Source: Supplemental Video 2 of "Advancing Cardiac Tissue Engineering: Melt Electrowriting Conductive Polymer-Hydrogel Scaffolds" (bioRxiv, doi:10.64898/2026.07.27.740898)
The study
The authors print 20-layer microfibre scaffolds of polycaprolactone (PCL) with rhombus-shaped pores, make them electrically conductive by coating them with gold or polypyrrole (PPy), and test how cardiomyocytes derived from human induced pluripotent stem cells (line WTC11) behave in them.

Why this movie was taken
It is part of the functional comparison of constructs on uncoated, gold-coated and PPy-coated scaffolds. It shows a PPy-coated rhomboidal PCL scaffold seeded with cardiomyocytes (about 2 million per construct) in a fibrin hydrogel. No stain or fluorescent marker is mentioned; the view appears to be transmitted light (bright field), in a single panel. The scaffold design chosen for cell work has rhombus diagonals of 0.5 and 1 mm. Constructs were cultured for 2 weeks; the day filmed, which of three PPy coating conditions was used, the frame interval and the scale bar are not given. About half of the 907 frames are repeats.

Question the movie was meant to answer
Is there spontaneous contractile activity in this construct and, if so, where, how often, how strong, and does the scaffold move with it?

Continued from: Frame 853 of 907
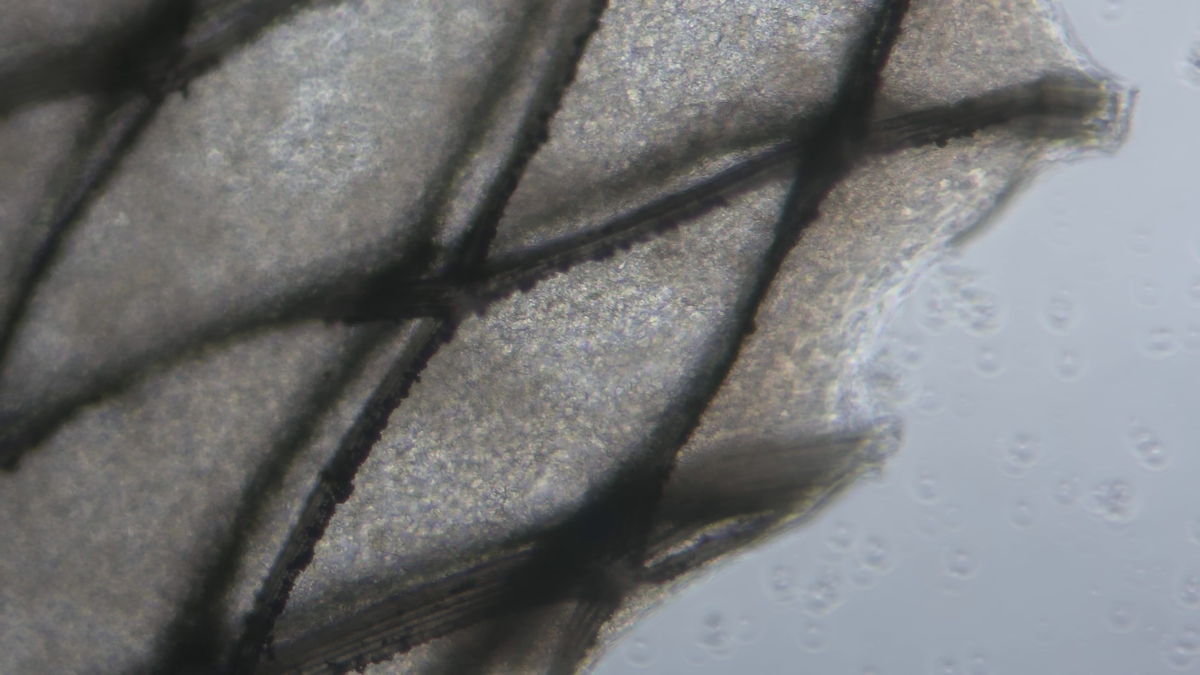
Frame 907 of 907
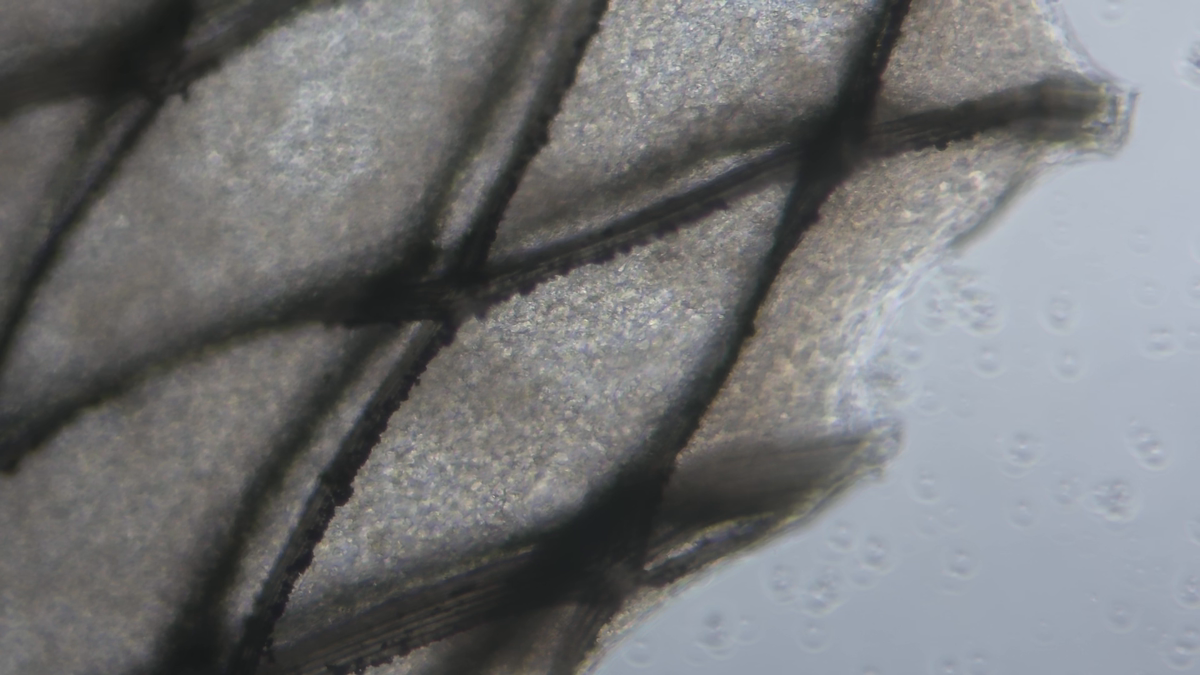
The cardiac tissue finishes recovering from its sixth beat and is returning to rest as the movie ends. Cells and struts creep toward the medium and settle while still displaced along the free edge. Near frame 899 they overshoot slightly, and in the last few frames they make the quick step back along the edge that has closed every earlier beat. The cell cluster near the pore's lower wall fades during this step, so tissue also moves in depth. The loose cells stay put.

This is the end of a relaxation rather than a new contraction: the step follows the inward stroke by about 98 frames, as in the fifth beat.

Overall, the cardiomyocytes beat spontaneously six times, about 150 frames apart, and the PPy-coated lattice is carried with its tissue by about 1% of a pore's width while its pores hardly deform. The muscle that drives it cannot be placed, force is unknown, and this movie alone cannot show what the coating's conductivity contributes.

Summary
This construct is engineered heart muscle: iPSC-derived cardiomyocytes in fibrin, filling the rhombic pores of a PPy-coated PCL lattice. In such cells generally, depolarization admits calcium, sarcomeres shorten, and calcium removal with elastic recoil restores length. Here the tissue reaches the coated walls, so force can pass to the fibres.

The tissue beat six times while loose cells in the medium stayed put. Each beat had the same order: rest, a fast inward stroke, a swing along the free edge, a slower recovery toward the medium, and a quick step back along the edge to rest. A small outward drift preceded the first three strokes. The strokes were half-way at about frames 54, 205, 362, 513, 652 and 806, and the steps back at about 117, 279, 436, 593, 748 and 903. Rest is the intermediate position, held still for roughly 35–60 frames with the sharpest texture. Inward is very probably contraction, because the stroke is brief and the field is slightly compressed at each peak. No frame interval is given, so times are frame numbers only.

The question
Is there contraction? Yes, very probably: six repeats of one movement against a stationary background. It appears spontaneous, though no stimulation details are given. How often? Every 139–158 frames, mean about 150. The gold-coated companion movie (Supplemental Video 1) beats about every 37 frames, so if both play at the same speed this construct is about four times slower. How strong? Inward excursion is about 1% of the central pore's width, and the field shortens by less than 0.2%. In the companion movie strain reaches about 0.6%. These are different fields of view, and force cannot be read. Does the scaffold move? Yes, but it is carried bodily: the central pore's walls keep their separation within about 0.1%. In other fibrin and melt-electrowritten tissues, also with 20 layers, contraction visibly deformed the lattice (PMC13577836). Where? The whole view starts within about one frame, so no origin can be placed. The driver may be local muscle pulling a stiff lattice along, in the pores or beyond the view. PPy's contribution cannot be judged from one construct.

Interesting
1. *Tissue and lattice move as a unit, and hardly deform.* The deeper neighbouring pore moves inward only about 70–75% as far as the central one, so some shortening may lie between them, or the pull may come from elsewhere. Confidence is high for the motion, low for its source. Whole-construct calcium imaging with strut tracking, then local laser ablation of muscle, could locate the driver.

2. *The displaced phase lengthens while the beat interval holds.* From inward stroke to step back it grows from about 63 to 98 frames, and the rest shortens. The strokes recur about every 150 frames, the steps back about every 157. Relaxation may be slowing in part of the tissue, or two poorly coupled regions may be drifting in phase; friction on the dish is another possibility. Confidence is high for the timing, low for the cause. Voltage mapping of the whole construct, with pacing to lock the regions together, would separate these.

3. *Texture blurs during every movement and is sharpest at rest.* Contraction probably also tilts or lifts the construct, so a flat view underestimates motion. Confidence is moderate. Side-view or fast volumetric imaging, plus sectioning for cardiac troponin T, would test it.

